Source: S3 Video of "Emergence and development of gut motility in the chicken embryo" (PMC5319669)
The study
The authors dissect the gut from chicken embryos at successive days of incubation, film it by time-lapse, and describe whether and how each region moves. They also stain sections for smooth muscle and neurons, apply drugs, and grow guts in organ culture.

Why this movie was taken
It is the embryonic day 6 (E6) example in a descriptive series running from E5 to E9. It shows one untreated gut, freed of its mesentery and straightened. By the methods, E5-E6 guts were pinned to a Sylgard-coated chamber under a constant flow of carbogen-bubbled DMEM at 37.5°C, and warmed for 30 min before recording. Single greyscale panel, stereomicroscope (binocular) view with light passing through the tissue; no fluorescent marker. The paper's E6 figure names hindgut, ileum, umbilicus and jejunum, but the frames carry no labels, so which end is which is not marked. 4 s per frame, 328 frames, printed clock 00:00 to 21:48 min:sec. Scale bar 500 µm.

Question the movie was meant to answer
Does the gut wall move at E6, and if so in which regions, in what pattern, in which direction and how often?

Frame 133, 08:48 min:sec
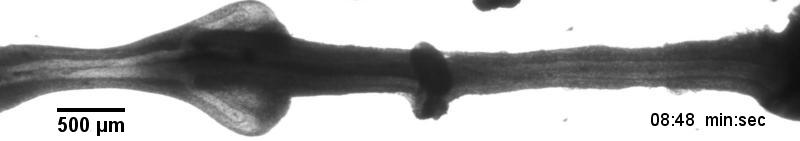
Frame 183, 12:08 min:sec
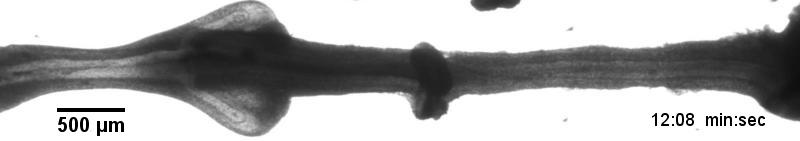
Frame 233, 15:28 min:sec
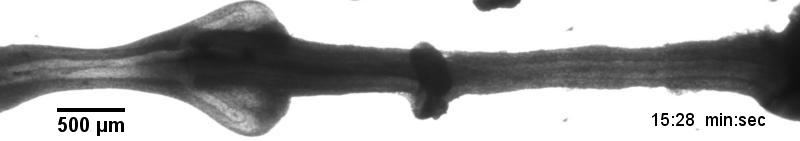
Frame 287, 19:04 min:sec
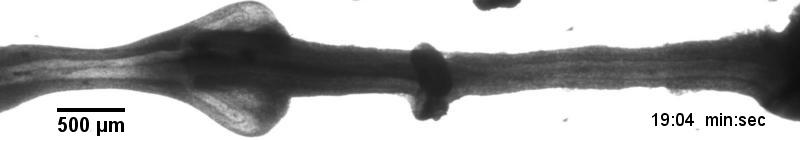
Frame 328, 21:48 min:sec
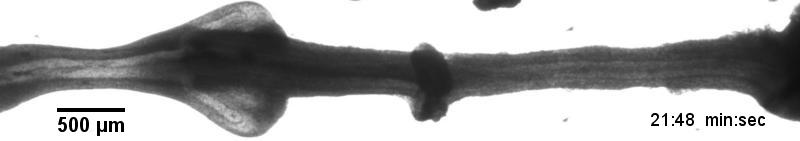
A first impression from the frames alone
One hindgut contraction fails to recruit the ileum after a long-then-short interval. The hindgut tugs at 17:56 and again at 19:08, after only 72 s. The 19:08 tug draws the caecal buds the usual 22 µm, but no ileal pulse follows; the kymograph stays flat until about 21:00, the longest gap of the movie. Simple ileal refractoriness does not fully explain this. The 19:08 tug came about 30 s after the previous ileal pulse, whereas tugs only 24 s after a pulse were followed by pulses early in the movie (02:12, 06:12, 07:36). One difference is history: the preceding cycles had lengthened to 100-112 s. In other excitable muscle, refractory time can lengthen with cycle length, so an early beat after long ones can be blocked. Block of that kind at the caecal junction is a guess. A chance failure, or two independent oscillators slipping by one beat, would look similar.

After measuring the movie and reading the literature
A gut contraction skips the ileum once
In one six-day chick embryo gut, 1 of 13 hindgut contractions was not followed by the usual ripple in the next segment (the ileum), and the next ripple appeared first beside the umbilicus instead of at the hindgut end.

The experiments that would settle the cause (pacing, calcium imaging, cutting the junction) cannot be done on a movie, and no second E6 gut is among the videos. What follows is one dropped beat in one gut.

At six days this hindgut tugged about once every 90 s. Each of the first 12 tugs (12 of 12) was followed 18-37 s later by a slow bow of the ileum that began at the caeca and passed the umbilicus. The segments were coupled: changes in hindgut interval reappeared in ileal interval, and shuffled timings almost never gave so tight a latency.

The 13th tug, at about 19:09, was full size and came 71 s after the previous one, but no ileal pulse followed. The observation is confirmed: 1 failure in 13. A fixed refractory time does not explain it, because the tug came 33 s after the last ileal trough and three earlier tugs at 23-26 s conducted. The proposed dependence on preceding long cycles is untested; comparable short rests that conducted all fell in the first 8 min.

The next pulse is of another kind. In 12 of 12 earlier pulses the caecal side of the mid ileum moved before the umbilical side. Here the umbilical side led, and a front reached the jejunum at the ordinary pace. The umbilicus did not move this way at the 14 other tugs. This suggests a start near the umbilicus. Three things speak against a clean escape beat. The caecal end moved as early as the umbilical side of the ileum, so two fronts may have met or the tube may have bent. The pulse began within 5 s of a hindgut tug, so stretch may have set it off. One early cycle also shows an unusually early jejunal trough with no skip.

At E7 ileal waves occur inside long hindgut silences, with no phase locking, although counts depend on the trace used. E8 was too crowded to score and E5 gave no count.

The source paper plots the gap in Fig 2 without comment. Its E6 averages, 16 mHz in hindgut and 8.9 mHz in ileum, suggest that unmatched hindgut beats are common (inference). The nearest result places wave origins at the umbilicus from E8, and a published model expects new origins where tissue has rested longest. A dropped beat followed by a wave from elsewhere is thus a known kind of behaviour; this is one possible early case.

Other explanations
1. Refractory time lengthened by the preceding long cycles (first reader's idea): about 15%. For: intervals of 109, 100 and 112 s came before the 71 s one. Against: 1 failure only; comparable short rests that conducted were all in the first 8 min, so history and run-down cannot be separated. Rest against latency: rho=-0.67 at x=360 (detrended r=-0.60, p=0.049), but -0.37 (p=0.26) at x=300 and -0.21 with another onset measure.

2. Chance failure, or weakening of the junction: about 20%. It fits 1 in 13. Against weakening: latency did not grow beforehand (19, 21, 18 s at x=300).

3. Independent oscillators slipping by a beat: about 10% at E6. Against: tight latency over 12 pulses and matching intervals. For: at E7 there is no phase locking.

4. Pulse present but unseen, or artefact: about 5%. Against: the same ileal measure finds the neighbouring pulses. Collision with an aboral wave is unlikely: none is visible before frame 309.

Origin of the gap-ending pulse, separate question: spontaneous, stretch-triggered, or two fronts meeting in mid ileum. Not decided.

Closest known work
Nearest: PMC8874353 (Shikaya 2022; opened). Wave origins at E8-E12 are frequent at the jejunum-ileum border, at the umbilicus. Same: site. Left as new: 1 event at E6, after a dropped hindgut beat.

PMC9465477 (Chevalier commentary; opened): model with random depolarisation and refractory time (10-60 s); the next wave most likely starts where most time has passed. Same: a new origin after rest is expected. Differs: a simulation for E8 onward without a junction.

PMC5319669 (source; opened): same movie; reports hindgut-to-ileum waves, unequal frequencies and collisions, not this skip.

PMC11903454 (opened): latent rhythm of chick caecum suppressed by faster sites. Other organ, shown by cutting.

PMC10245550 (opened): optogenetic E12 hindgut and cloaca; one-way coupling. Other junction.

PMC5775268, PMC8100207: search results only, not opened.

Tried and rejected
- Ileal width as the only signal: too small and mixed with the tug.
- Axial strain maps: too noisy.
- Recovery-dependent latency as proof of refractoriness: depends on position and onset measure.
- Faster conduction after rest as the cause of the short final latency: not accepted, because the umbilical side moved before the mid ileum.
- My first reading, a wave running from umbilicus to caeca: narrowed, because the caecal end moved as early.
- Exclusive link between skips and early distal firing: weakened by the early cycle near frame 38.
- Tug 15: movie ends too soon. E8 beat matching: too crowded.

